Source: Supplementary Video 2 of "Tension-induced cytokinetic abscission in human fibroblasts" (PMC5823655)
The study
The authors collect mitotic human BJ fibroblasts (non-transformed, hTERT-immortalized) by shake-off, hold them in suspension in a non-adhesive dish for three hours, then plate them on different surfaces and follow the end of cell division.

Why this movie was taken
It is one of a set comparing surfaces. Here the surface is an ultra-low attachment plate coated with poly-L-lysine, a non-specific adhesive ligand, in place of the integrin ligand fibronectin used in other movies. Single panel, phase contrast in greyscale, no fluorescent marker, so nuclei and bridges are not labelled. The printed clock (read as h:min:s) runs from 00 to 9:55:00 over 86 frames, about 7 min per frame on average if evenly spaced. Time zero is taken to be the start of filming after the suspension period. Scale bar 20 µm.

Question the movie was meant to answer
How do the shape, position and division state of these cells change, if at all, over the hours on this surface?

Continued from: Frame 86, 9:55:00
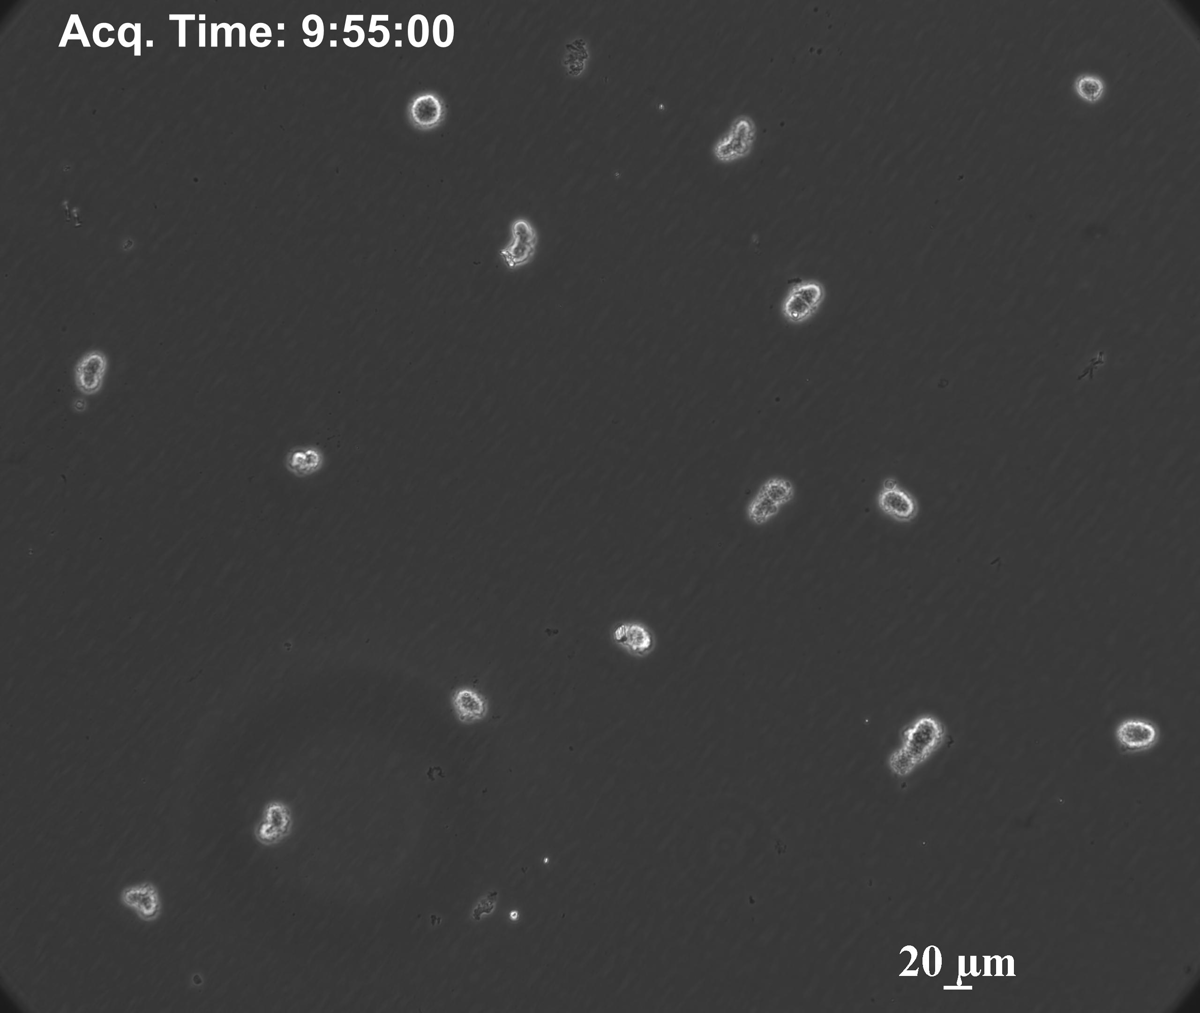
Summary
After anaphase, a RhoA-directed actomyosin ring divides the cell, and ESCRT-III later cuts the remaining bridge. In BJ fibroblasts kept in suspension the midbody is gone after about three hours and septins hold the bridge, which most cells then break by traction on fibronectin (PMC6702736). Poly-L-lysine binds cells by charge without being an integrin ligand. At 00, fifteen fibroblasts were compact, mostly oval, some waisted. Over 9:55 they stayed bright-rimmed, without lamellipodia, while changing outline. Several repeatedly became small and bright, then elongated (the central cell at 3:58–4:12, the lower-left at 8:24–8:38), probably by tipping on a small contact. Smooth round blebs, such as those at 4:05–4:26 and 7:07–7:28, show cortical pressure as well. The large lower-right cell was lobed at 3:51, smooth at 6:53 and lobed again from 8:10. Most cells stayed near their starts, but three ended roughly 47–57 µm away.

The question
Shape keeps changing, but mostly reversibly: the fibroblasts alternate between lobed, oval and compact forms without visible spreading. The movie answers this clearly; compare 00, 3:51, 6:53, 8:38 and 9:55. In companion movies, one followed pair each, cells on fibronectin flatten within about half an hour; daughters part by about 7:35 on a coated plate and 4:10 on a stiff matrix, but not by 8:34 on a soft one. For division the answer is partial. No cell resolves into two separated daughters, even where a line or sharp waist marks two halves. Whether abscission failed, furrows regressed, or cut daughters stayed together cannot be told without labelled nuclei and bridges. Poly-L-lysine tethering thus appears insufficient for spreading or separation. Missing integrin signalling and missing traction could both explain this; reduced viability is not tested here.

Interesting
1. The cell left of centre, round for over six hours, elongates at 7:35 and forms two nearly equal lobes by 7:42, each narrower than the sphere was. This looks like cleavage after a delayed mitotic exit, as reported in cells lacking adhesion (PMC9791049), rather than a pair lying over. Confidence is moderate. Label DNA and tubulin to see whether anaphase precedes it.

2. The far-upper-right cell does the opposite: two-lobed until 0:56, one oval at 1:03, then nearly round for about six hours and slightly wider than its lobes. Furrow regression to a binucleate cell is likelier than an end-on view, with moderate confidence. The large upper-right oval instead keeps a midline from 9:06 to the end. Label septin, membrane and DNA to compare them.

3. The central cell, the upper lobed cell and the cell with the large refractile particle move more than a body length without a leading edge, while the top-left cell hardly moves. The attached particles swing around their cells, so rolling on weak contacts is likely; what powers it is uncertain. Track cells with and without blebbistatin, imaging contacts by interference reflection or TIRF.

